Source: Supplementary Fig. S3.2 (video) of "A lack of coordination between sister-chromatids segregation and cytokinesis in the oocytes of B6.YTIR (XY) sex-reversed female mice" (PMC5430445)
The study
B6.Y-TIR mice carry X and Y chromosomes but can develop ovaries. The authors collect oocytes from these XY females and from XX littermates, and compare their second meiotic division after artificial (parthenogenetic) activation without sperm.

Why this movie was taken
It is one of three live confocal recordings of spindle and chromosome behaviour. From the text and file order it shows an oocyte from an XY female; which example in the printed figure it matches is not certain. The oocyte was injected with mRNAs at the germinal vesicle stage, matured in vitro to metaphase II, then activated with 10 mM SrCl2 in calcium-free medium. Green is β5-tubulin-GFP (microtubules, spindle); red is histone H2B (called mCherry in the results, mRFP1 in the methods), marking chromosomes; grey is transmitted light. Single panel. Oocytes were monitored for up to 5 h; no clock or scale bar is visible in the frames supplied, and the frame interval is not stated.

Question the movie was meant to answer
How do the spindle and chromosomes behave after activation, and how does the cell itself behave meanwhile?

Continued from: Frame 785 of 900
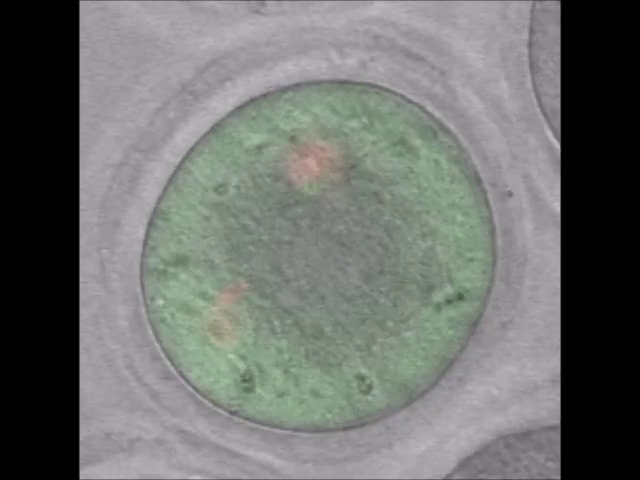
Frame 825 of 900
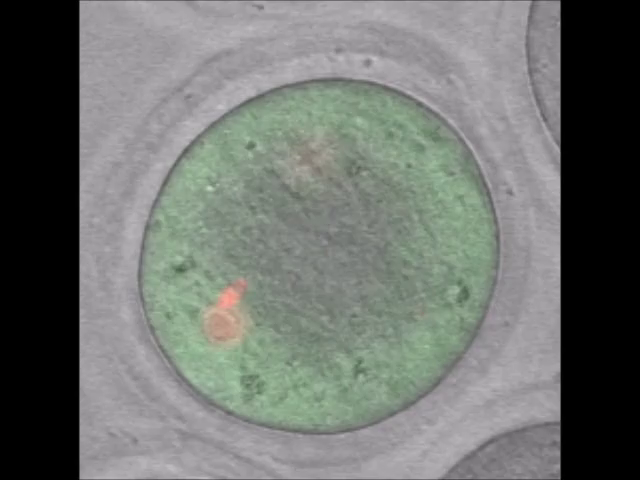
The egg remains in early interphase, with two nuclei probably assembling in one undivided cytoplasm. Focus has finished one pass through its depth and begun another, and the nuclei are becoming more clearly unequal.

At its best-focused depth the upper nucleus is about 15% wider than the lower. When both first rounded up, the upper was no wider, so it has swollen more, probably through faster nuclear import. Its steady growth is hard to explain by unequal chromosome number alone or by depth blur, because the depth difference has stayed the same. The lower nucleus has grown a little too, and in sharp focus its interior now looks dimmer than its rim, perhaps the first loosening of chromatin there.

The upper nucleus keeps a short, blunt tail and the lower one its tapering lobe, so the trailing chromatin has not been absorbed. The stranded chromosome stays separate from both nuclei, with a gap between it and the tubulin-GFP spot, so nothing suggests late capture by microtubules. The cortex shows no furrow in these planes, so both chromatin sets remain inside.

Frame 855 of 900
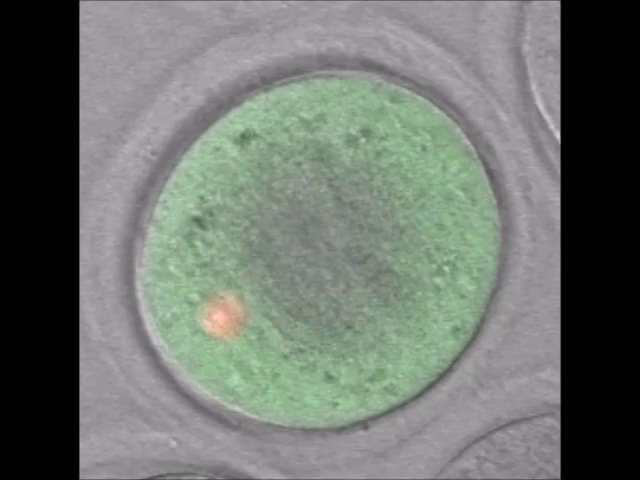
The egg remains in early interphase with two nuclei in one undivided cytoplasm, and the upper nucleus increasingly looks like a growing pronucleus. Focus has crossed the cell and restarted, which explains the apparent exchange of one nucleus for the other. In its best-focused planes the upper nucleus has a crisp H2B outline and is wider than on any earlier pass, continuing a steady increase since it first rounded up. Nuclear import through a completed envelope is the likely cause. It began no wider than the lower nucleus, so extra chromosomes alone would not explain the growth, though they could still contribute.

The upper tail is a short, pointed lobe broadly continuous with the sphere, as if enclosed with the main nucleus. A faint curved line just inside its edge could be a nuclear boundary, though none is resolved. Faint tubulin-GFP persists on its inward side, and no furrow appears in these planes.

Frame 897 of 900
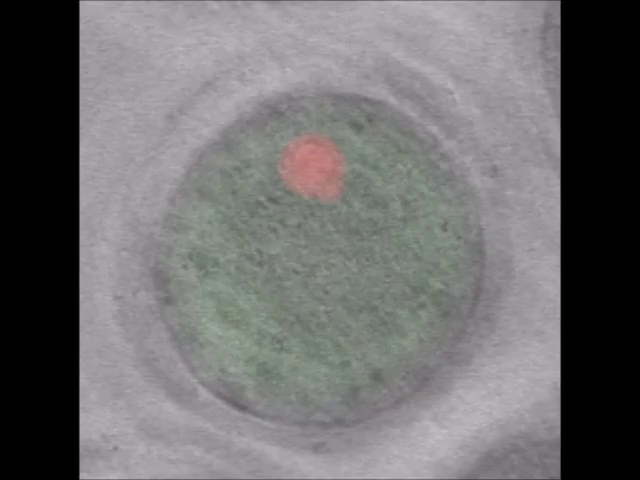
The egg ends the recording, within these last few frames, with two unequal nuclei and a stranded chromosome in one undivided cytoplasm. Focus crosses the cell once more and brings both nuclei near their sharpest. The upper is about 15-20% wider than the lower, so roughly one and a half times its volume if both are spheres. Since first rounding up it has widened by about 40% and the lower by only about 15%, so both have probably begun importing protein and swelling, the upper faster. Extra chromosomes in the upper set could contribute, but H2B signal cannot decide because it dims with depth.

The upper tail is now a short point broadly continuous with the nucleus, probably enclosed with it. The lower lobe still projects from its sphere. The stranded chromosome, now a compact spot, remains apart from the nearby tubulin-GFP spot, and faint tubulin persists beneath the upper nucleus.

The cortex is smooth and no second polar body is present in the planes seen. This egg therefore separated its chromatin untidily, began a furrow that missed both chromatin sets and regressed, then left M phase undivided, apparently retaining both sets. The furrow's failure may reflect a spindle that moved inward from the cortex.

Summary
A metaphase II egg normally destroys cyclin B and securin after activation, separates sister chromatids, and pinches off one set beneath a polarised cortex. This XY egg began with condensed, poorly aligned chromosomes on a bulky spindle set in from the cortex (frame 1). The spindle turned, and anaphase began between frames 41 and 43; chromatin reached both poles by about frame 87, presumably through separase, with trailing arms. Cortical shoulders at frame 61 became a two-sided furrow at frames 87–103, cutting off a broad lobe that held no visible chromatin. The furrow relaxed by frames 105–129 and the egg was nearly round again by about frame 159. The midzone then shrank to small patches by frames 257–319, probably as Cdk1 activity fell, yet the two masses kept moving apart, from about a fifth to half of the egg's diameter by frame 441. Both formed nuclei by frame 359. The upper one then widened by about 40% and the lower by about 15%. The recording is 24 passes through depth, so frame number is not a uniform clock; over at most 5 h, evenly spaced passes would be up to about 13 min apart.

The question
The movie answers much of this. The spindle supported anaphase and then disassembled, but segregation was disorderly: the chromatin ended as two nuclei plus a stranded chromosome. The cell did try to divide, but its furrow lay outside both chromatin sets and regressed, so nuclear exit from meiosis continued without completed cytokinesis. Another oocyte filmed in the same study (Fig. S3.1) began with its spindle near the cortex, formed a furrow while the spindle dipped inward, then returned one pole to the cortex and extruded it. Here neither pole returned in time. That is a plausible cause, not a demonstrated one. Early passes cover fewer depths, so structures above or below could be missed. The movie cannot show chromatid number, cohesin cleavage or calcium rises, and one egg cannot show that the XY genotype caused the failure.

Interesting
First, the furrow formed and collapsed within about three passes, while the spindle moved inward after anaphase onset (frames 61–157). In other mouse eggs, furrow contraction and outward attraction of chromatids compete (PMC8448345), and midzones far from the cortex induce no furrow (PMC3179692). Perhaps contraction won here and the spindle left the furrow's range. I am sure of the furrow and its regression, but not of the cause. Labelled RhoA, myosin and Cdc42 activity in XX and XY eggs would test it.

Second, the stranded hook seems to come from a strand on one flank of the anaphase spindle (frames 87–131); the small chromosome outside the opposite flank earlier (frames 29–87) joined the lower mass. The sequence is fairly well supported, with gaps between passes. Whether it is a sex chromosome is a guess; X and Y FISH with kinetochore and lamin staining could tell.

Third, the nuclei began similar in width and ended with the upper about 15–20% wider, which favours faster swelling over unequal inheritance alone. They had also moved apart after most spindle microtubules were gone, perhaps by cortical attraction or flow. I am confident of both trends, less so of their causes. A nuclear import reporter, chromosome counts at the next mitosis and actin inhibition after anaphase would separate these.

